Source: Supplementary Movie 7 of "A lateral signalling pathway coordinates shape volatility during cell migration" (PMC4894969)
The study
The authors study how single human breast cancer cells (MDA-MB-231) change shape and move in culture, and test the part played by the planar cell polarity protein Pk1 and proteins linked to it. Cell outlines are fitted with ellipses to follow the ratio of long to short axis over time, and cell centres are tracked for speed.

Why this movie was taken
It compares two culture media, with no gene knockdown described. Left panel (label DMEM): control medium. Right panel (label ACM): active conditioned medium, collected from mouse fibroblast L cells and containing their exosomes. In the migration assay each was mixed with an equal volume of RPMI with 5% serum, and cells were seeded sparsely. Phase contrast, no fluorescent marker, 10x objective. Imaging began 1 h after seeding and treatment; 18 frames, 60 min apart by the caption (the methods give 2 images per hour). No clock is printed. Each panel has a scale bar at lower left; its value is not given in the text.

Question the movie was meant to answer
How do cell shape and cell movement over time compare between the two media?

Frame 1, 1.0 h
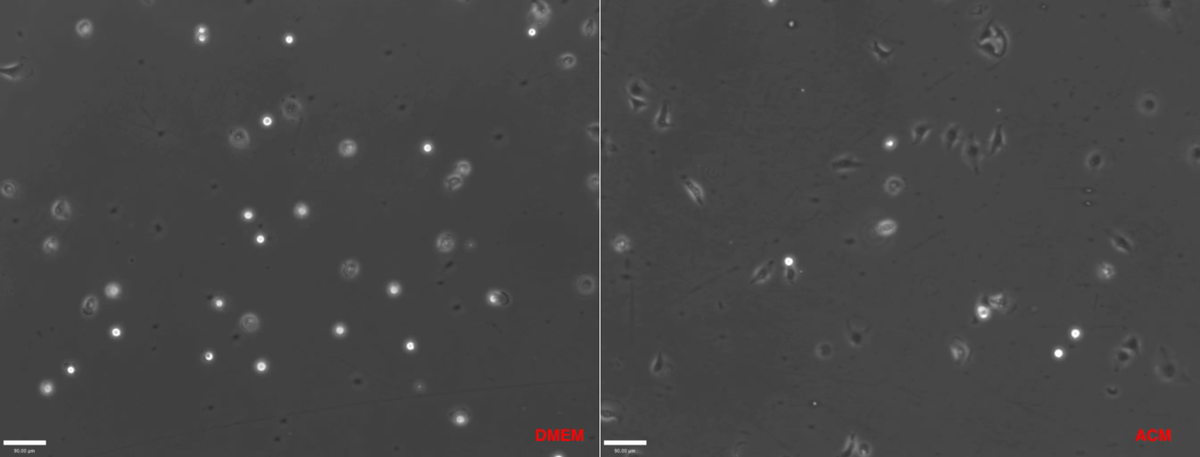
These are MDA-MB-231 cells, mesenchymal-like human breast cancer cells seeded sparsely enough that most must move alone. After landing, such a cell binds the substrate through integrins and spreads by Arp2/3-driven actin protrusion. To migrate it must then break symmetry, with Rac-driven protrusion at the front and RhoA–myosin contraction at the rear, so elongation is a rough readout of polarity. The experiment asks whether fibroblast-conditioned medium, with its exosomes, alters that shape change and the movement that follows; Pk1 and its partners are the suspected link, but nothing here reports them directly.

One hour after seeding, the two populations are already at different stages. In DMEM many cells are still tall, phase-bright spheres, and most of those that have begun to flatten are round discs with no clear front, so adhesion has started without an evident axis. In ACM only a few cells remain spherical; most are flat and phase-dark, and many are spindle-shaped or tapered, as in the close-up, so they have spread and begun to elongate. Exosomes could be responsible, but soluble factors or matrix proteins such as fibronectin in the medium could also speed spreading, and one field per condition leaves room for seeding differences. A single frame says nothing yet about motility.

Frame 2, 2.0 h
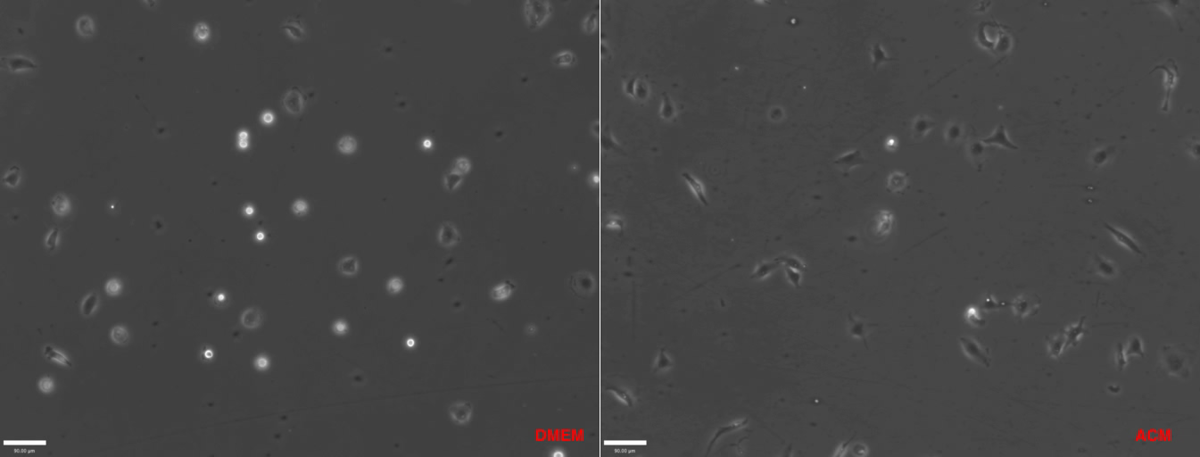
Spreading cells in ACM are now turning into polarized ones. The two spheres in the close-up have flattened within the hour and already carry protrusions, a rounded neighbour has become a spindle, and another cell has drawn out into a long, thin one. Adhesion and symmetry breaking therefore nearly overlap here, probably because integrin-driven Rac protrusion becomes confined to opposite ends soon after contact. One cell has apparently shifted roughly 50 µm from where it lay beside its bright neighbour, an early hint of movement; the fine line beside it runs through a speck of debris, so it is not good evidence of a tail.

DMEM cells are advancing too, but more slowly. A few spheres have flattened and some discs have become oval or short spindles, yet many spheres remain and most cells have hardly moved. This looks more like delay than a block. One flattened DMEM disc has apparently been replaced by a bright doublet, possibly a division, though an hour's gap leaves that unproven.

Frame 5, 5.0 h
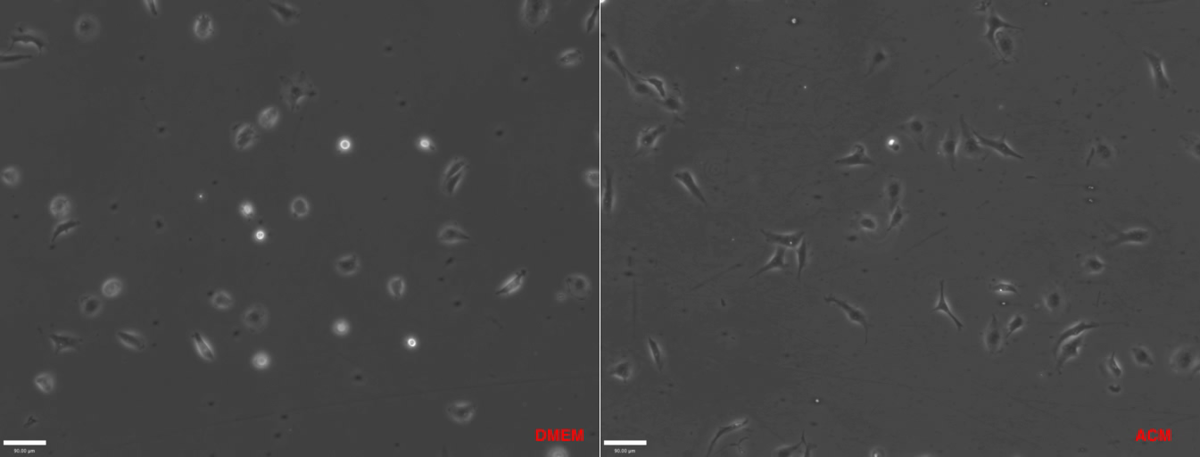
The two populations now differ in behaviour as well as timing: ACM cells are migrating, while DMEM cells are mostly still spreading in place. ACM cells have become bipolar or three-pointed, with long, thin processes, and enough have changed position that some are hard to match from hour to hour. One cell of the central cluster has drawn out a tapered process of its own; the longer straight line beyond it was there at 1 h and is a fixed mark on the dish, not a tail. Cell shapes keep changing, as expected if front protrusion and rear myosin contraction are cycling.

In DMEM, several spheres flatten between 2 and 4 h. One becomes a spindle, but others stop as ovals or discs, and their centres hardly shift. Flattening alone therefore does not bring movement; a stable front–rear axis is probably the limiting step. A few spheres remain unspread. One spread cell rounds up abruptly at 5 h, perhaps entering mitosis, though detachment or stress could look similar. The earlier doublet flattened into what looks like one oval outline, with no separated daughters, so division remains unproven.

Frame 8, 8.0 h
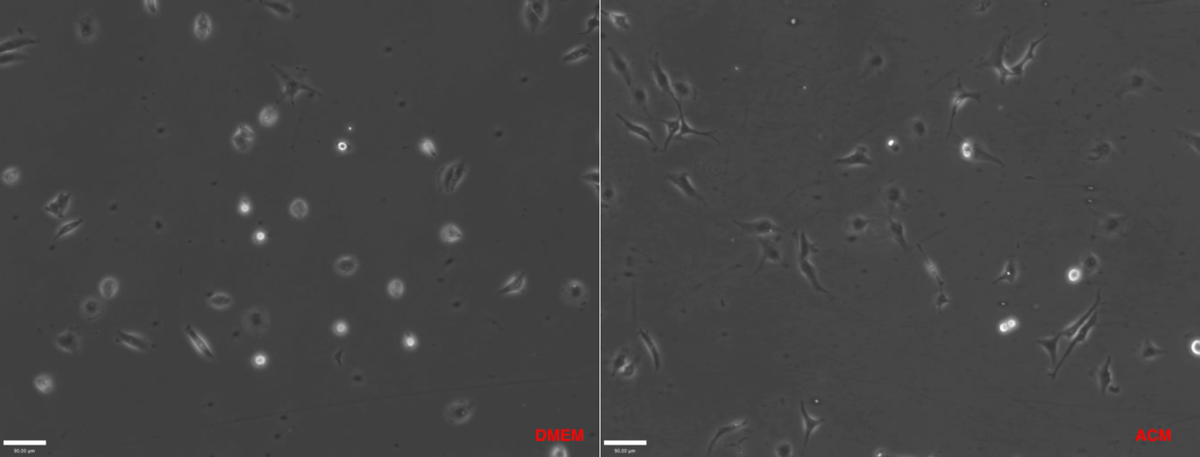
ACM cells are now dividing as well as migrating. The clearest case lies below the small spread cell in the close-up: a spindle brightens at 7 h and is a pair of touching spheres at 8 h, as expected when a cell dismantles its adhesions, rounds under cortical actomyosin tension and cleaves. Bright doublets elsewhere probably have the same origin; those near the upper-left group and at lower left flatten within an hour, apparently adding daughters. Two more spread cells have just rounded, perhaps entering mitosis. Such episodes briefly lower the fitted axis ratio without meaning lost polarity. Between them, the central cluster loosens, and one cell stretches to roughly 200 µm from tip to tip at 7 h, then shortens, probably as its tail retracts.

DMEM cells barely move. One becomes more branched; another rounds by 7 h and respreads angularly, possibly as two cells. Most of the spheres still bright have been round since seeding, which fits slow or weak adhesion better than mitosis. The spread cell that rounded at 5 h is the exception: it is uneven at 6 h, perhaps cleaving, and is still a bright sphere at 8 h, so slow mitosis, slow respreading or detachment all remain possible.

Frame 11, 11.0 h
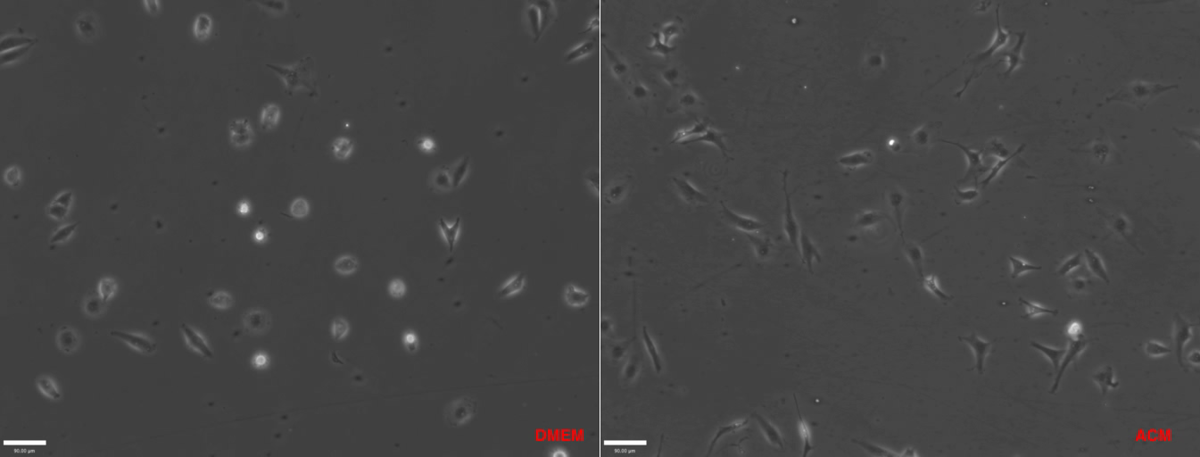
ACM cells are completing divisions and their daughters rejoin the migrating population almost at once. The pair of touching spheres below the small spread cell has become two flat, pointed cells by 9 h, and these then move apart. Daughters probably readhere and rebuild a front and rear quickly, so division interrupts elongation only briefly. The bright sphere beside the flat neighbour stays round through 10 h, then two extra flat cells lie there at 11 h, so it probably divided after a long rounding, though cleavage fell between frames. Migration continues alongside: the very long cell has its body at one end at 9 h with the old process reduced to a thin tail, and by 10 h the tail is gone, a completed step of anchoring, pulling and release. One of the two long aligned spindles has apparently just rounded, perhaps entering mitosis.

DMEM cells also divide: a disc becomes a bright doublet at 9 h, then two narrow cells by 10 h that remain paired in a V at 11 h. Slow movement there is therefore not simply loss of viability or cell-cycle arrest. One sphere that had been round since seeding flattens at 9 h, which fits delayed adhesion, and the cell that rounded at 5 h spreads again as a mottled disc at 11 h. Most DMEM cells still hold position.

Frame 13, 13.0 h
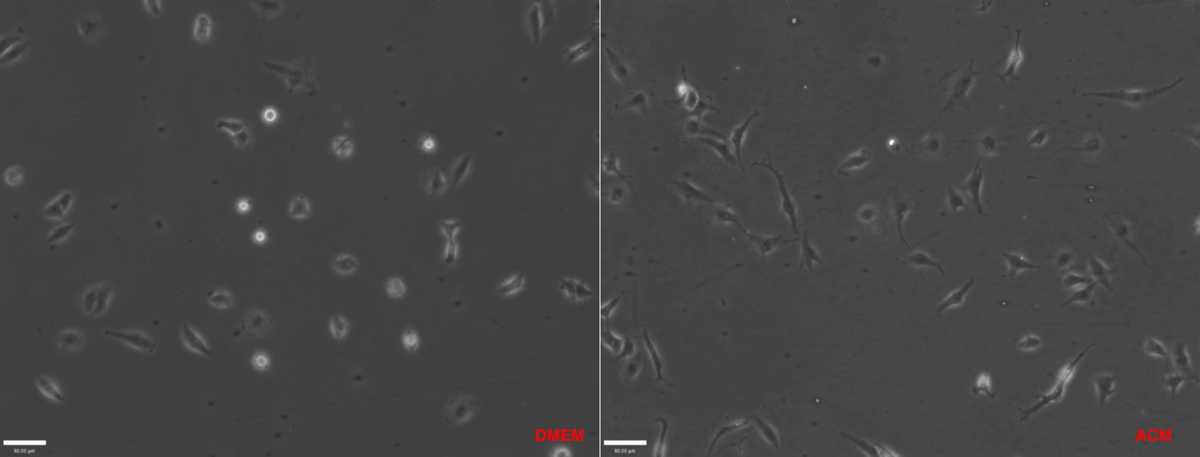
ACM cells keep repolarizing after each rounding, so their elongation is sustained although individual shapes turn over. At 12 h a sphere sits on the long spindle with a thin strand, probably a retraction fibre, leading away from it. By 13 h an elongated body lies along that line, as if surviving attachments guided respreading. Whether this was the cell rounded at 11 h, or a division, is unclear, because another bright cell appears nearby at 12 h and flat, pointed cells replace it. The cell near the far edge lengthens steadily at both ends, whereas a three-pointed cell contracts and brightens, perhaps before mitosis.

In DMEM, a cell at the right edge brightens at 12 h and is apparently two cells at 13 h, and one disc rounds up at 13 h. The V-shaped daughters now lie end to end. The oval left by the early bright doublet finally resolves into two bodies, one drawing out to a point and one round, so that doublet probably was a division whose daughters stayed pressed together for about ten hours. These cells can polarize, then, but few convert this into travel; several spheres still have not spread.

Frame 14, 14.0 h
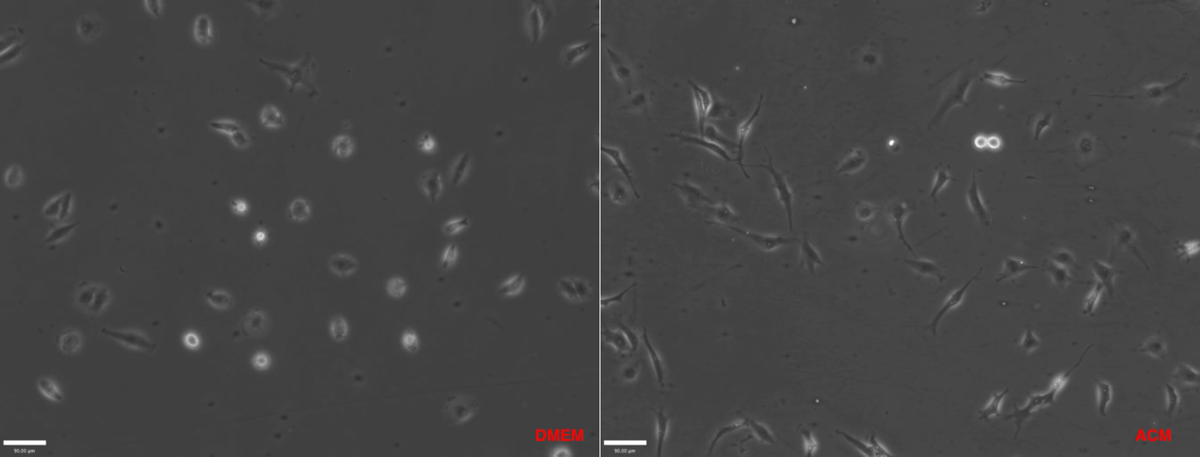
ACM cells are rounding for division while others break symmetry. In the close-up, a flat, roundish cell is replaced within the hour by two touching bright spheres. Each is about 30 µm across, as large as a whole rounded cell elsewhere, and a second flat cell that lay nearby is no longer to be found, so this may be one very large cell that cleaved or two neighbours rounding side by side. The far-edge cell, extended at both ends at 13 h, now has its body shifted toward one end, with the opposite process thinned to a trailing strand. Both tips have hardly moved, suggesting that adhesion anchors them while actomyosin pulls the body forward before the tail releases. A contracted, bright cell nearby has swung its long axis by roughly a right angle and remains elongated, so contraction and brightening need not mean mitosis. At the right edge, a compact bright cell moves into view with short, spiky attachments.

In DMEM, the disc that rounded at 13 h flattens again within the hour as one three-cornered outline, with no visible division, and a spindle rounds up, perhaps entering mitosis. The end-to-end daughters separate into two short cells. The branched cell reshapes its protrusions, but its body, like most neighbours, hardly travels.

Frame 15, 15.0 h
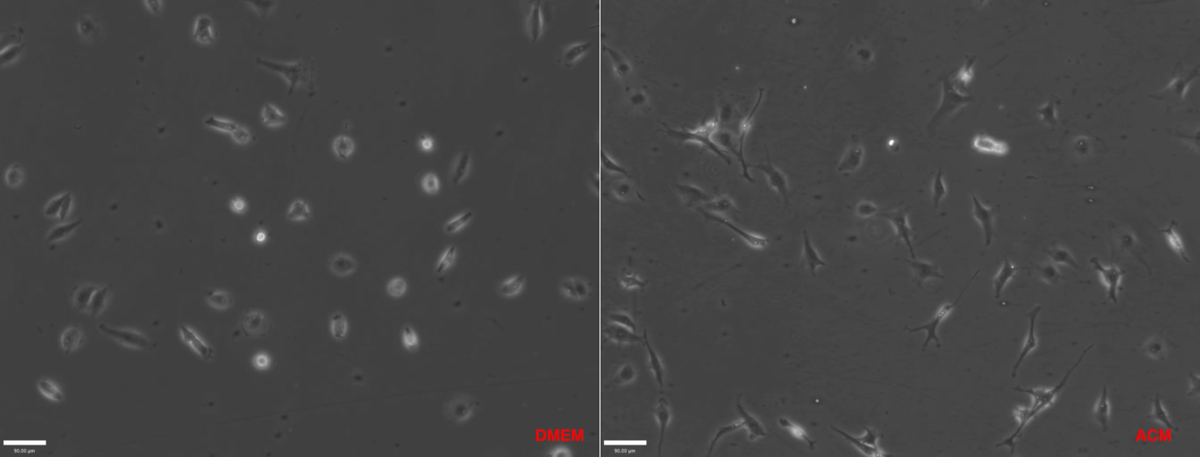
ACM cells are moving by pulling their bodies away from anchored tails. The far-edge cell has released its trailing strand: its body now sits at the end it was moving toward, with only a short process behind, completing the step inferred at 14 h. Two other cells show the earlier phase. Their bodies advance while the tips of long processes stay put, probably because rear adhesions yield more slowly than actomyosin contracts.

Elongation can also be fast. In the close-up, a compact four-pointed cell appears to become a long bipolar spindle within the hour, and the compact, spiky cell that came in at the right edge stretches out as one cell, so its compact shape was not a division. The touching spheres are flattening into a joined, elongated body.

In DMEM, the spindle that rounded at 14 h is elongated again, along the same axis to within a few degrees and in the same place. A crease across its middle suggests two daughters lying end to end. In other cells, retraction fibres and lasting adhesions carry a memory of interphase shape through mitosis (PMC7614879), and that could explain this return. Another cell rounds up, and the branched cell resolves into a tapered shape, yet centres barely shift.

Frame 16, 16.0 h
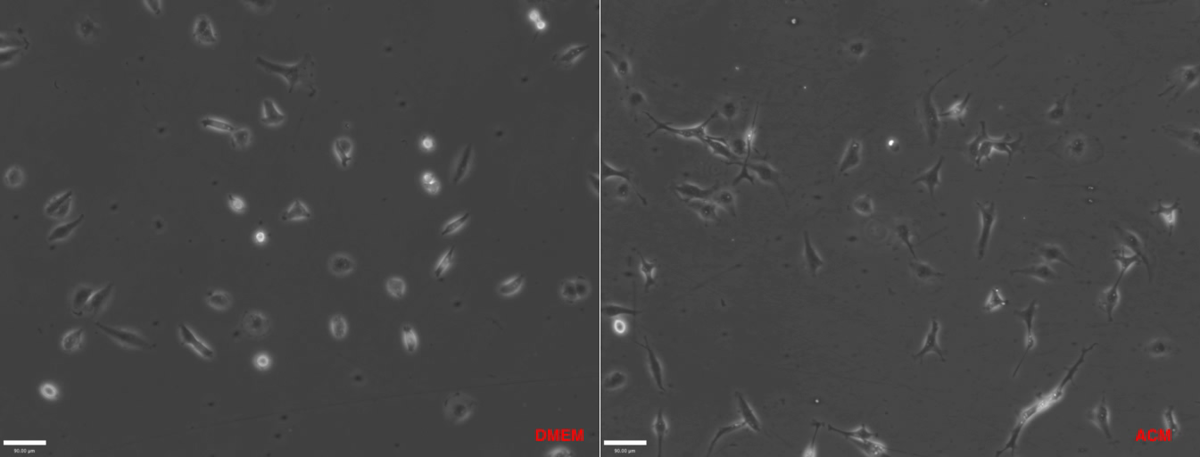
The ACM cells that rounded together are rebuilding protrusions two hours later. In the close-up, the joined body flattens into at least two adjacent cells with many short processes, so protrusion restarts at many sites and none yet has one clear front. Nearby, the spiky cell at the right edge shortens again onto three anchored points, consistent with repeated cycles of stretching and actomyosin contraction. A spindle lengthens, while a broad, round cell stays flat, so not every ACM cell elongates. Below, a thin strand now joins two bodies where one branched shape lay. Two separate cells lay side by side there at 14 h and overlapped at 15 h, so these are more likely neighbours drawing apart while still attached than daughters of a new division.

DMEM cells are still proliferating: a spindle at the upper edge becomes a bright doublet, and so does the cell near the long-lived spheres that rounded at 15 h, both probably divisions. A short spindle near the lower left rounds up, perhaps entering mitosis. The disc formed by the cell that rounded at 5 h grows a single pointed end and a paired cell elongates, yet centres hardly shift. Division continues, then, while migration lags.

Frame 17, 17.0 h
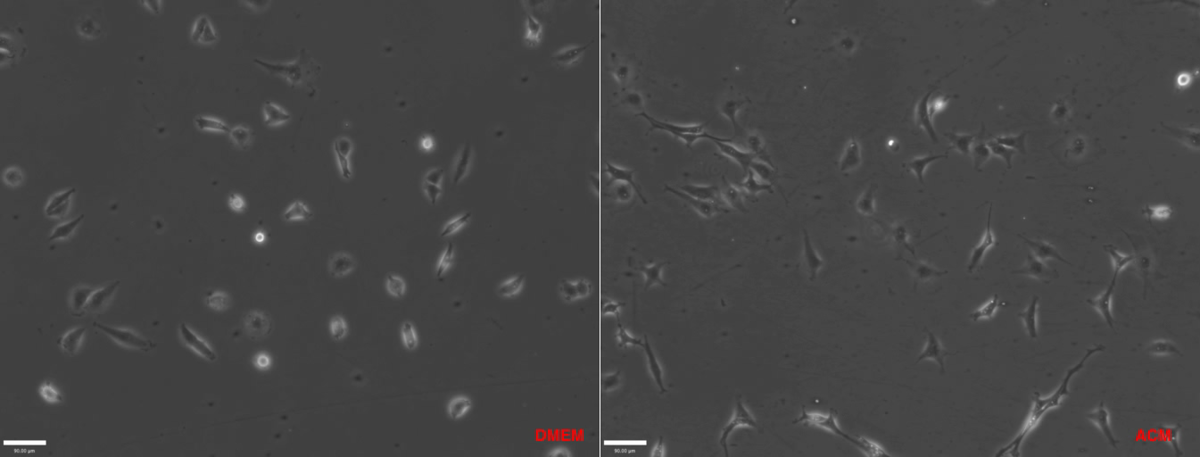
ACM cells are still moving by anchoring a tail and shifting the body. In the close-up, the spindle moves its body away from one tip that barely shifts, thinning that end into a long process, as expected if rear adhesions hold while actomyosin contracts. The flat cell beside the strand-linked pair also displaces its body, leaving fine processes behind. The pair itself stays joined by its strand, as neighbours still adhering would. The group from the two large spheres flattens into broader, separable cells, apparently four rather than two, so respreading precedes a clear front and more than one simple division must lie behind it. Meanwhile, the far-edge cell that released its tail earlier rounds into a sphere, probably entering mitosis; the spiky cell below it compacts into a bright body, but it has elongated from such a shape before, so division is unproven.

In DMEM, both bright doublets lose their rounded shape: the one near the long-lived spheres becomes two small adjoining cells, supporting division. One oval lengthens. A flat disc near the lower edge contracts and brightens, perhaps rounding for mitosis, yet most centres hold position.

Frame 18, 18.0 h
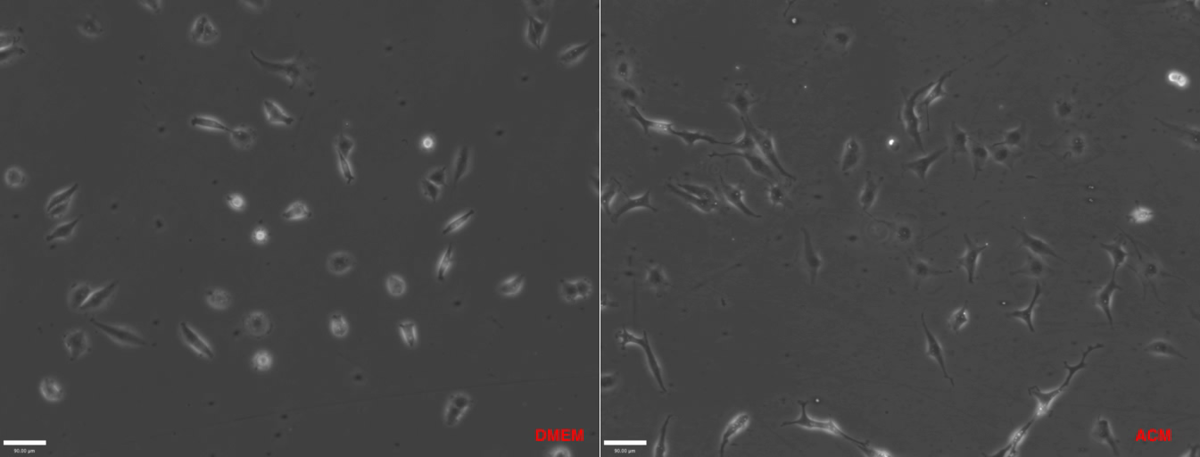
ACM cells are finishing the cycles seen earlier. In the close-up, the spindle with the thinned process has lost it, and its body lies farther from the old tip as a compact, several-pointed cell, so its tail probably detached and retracted. The group from the two large spheres separates into four distinct bodies, as expected if two cells had rounded side by side and both divided; a multipolar division of one very large cell is the alternative. At the far edge, the sphere that rounded at 17 h is now an elongated bright doublet, supporting mitosis. The compacted spiky cell shifts but stays bright and single, so it has not visibly divided. The strand-linked pair remains joined. Below, one cell stretches into a long spindle and another becomes three-pointed.

DMEM cells still hold position. The flat disc that contracted at 17 h now shows two dark bodies in one outline, apparently a division, and the short spindle that rounded at 16 h respreads as a disc instead of recovering its axis. The branched cell tapers further, an oval darkens and lengthens, and several spheres persist. Overall, ACM cells spread and elongate earlier and travel farther, while both populations apparently divide. From hour to hour, the typical matched outline shifts about 3 µm in DMEM and about 10 µm in ACM, the latter an underestimate because fast cells are hard to match. This fits sustained polarity cycling in ACM, but neither exosomes nor Pk1 is tested directly here.

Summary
MDA-MB-231 cells move by adhering, spreading and breaking symmetry, then cycling front protrusion with rear contraction. In ACM-stimulated cells, other work ties the protrusions to formin-driven actin remodelling (PMC6541620). In ACM, most cells were already flat at 1 h and many tapered. By 2 h new protrusions appeared, and by 5 h bipolar or three-pointed cells were changing position. Bodies then advanced while tails stayed anchored and later let go, as in a cell stretched to about 200 µm at 7 h that lost its tail by 10 h, and the far-edge cell at 14–15 h. Elongation was not steady: cells stretched, shortened and reoriented, and division interrupted it. The clearest division ran from a spindle through a doublet at 8 h to two flat cells at 9 h.

In DMEM, many cells were still spheres at 1 h. They flattened asynchronously over many hours, often into discs or ovals, and a few remained round at 18 h. Some became spindles or branched and several divided, but daughters often stayed pressed together for hours and most cells barely moved. Delayed adhesion probably explains the early lag; weak or unstable polarity may explain the later immobility.

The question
ACM cells spread and elongate earlier, change shape more often and travel farther. DMEM cells remain rounder and mostly hold position, although more become oval or spindle-shaped late. From hour to hour, the typical matched outline shifts about 3 µm in DMEM and about 10 µm in ACM, and about 80% of outlines in DMEM but 40% in ACM have a successor within 8 µm. These are rough figures that underestimate ACM, where hourly gaps make fast cells hard to match. The movie answers the comparison clearly in direction but only partly in size, with one field per medium.

The companion knockdown movie helps. Control-siRNA cells in ACM shift by a similar amount, about 13 µm per hour, so the movement is repeatable; but most of them are still round at 1 h, so the head start in shape seen here at 1 h may owe something to seeding or handling. The present movie cannot show whether exosomes, other components of the medium or Pk1 cause the difference. Other work reports that purified exosomes from these fibroblasts also stimulate protrusion and movement (PMC6541620).

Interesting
First, elongation and travel can separate. Two DMEM spindles among the lower cells keep nearly the same place from 8 to 18 h. Pk1-silenced cells in ACM, in the companion movie, also become long yet shift only about 4 µm per hour. Elongation may need front–rear asymmetry or rear release to become movement. I am fairly confident of the observation, less of the cause; imaging Rac and RhoA biosensors with paxillin would test it.

Second, some ACM cells join into end-to-end chains by 16–18 h, at the upper left and lower right. They could be following each other, adhering or sharing matrix tracks; incomplete separation of daughters is also possible. Confidence is moderate for contact, low for mechanism. Lineage tracking, membrane labels and density-matched cultures would help.

Third, some cells may remember their axis through rounding. One of the stationary DMEM spindles rounds at 14 h and is elongated again at 15 h along the same line to within a few degrees, perhaps as two daughters; an ACM body at 13 h lies along a strand seen at 12 h. Another DMEM spindle rounds at 16 h and respreads as a disc, so the memory is not universal. In other cells retraction fibres carry such memory (PMC7614879). Confidence is moderate for the 14–15 h case, low for the ACM cell and for the cause. Imaging every few minutes with membrane and histone labels, then cutting fibres by laser, would test this.

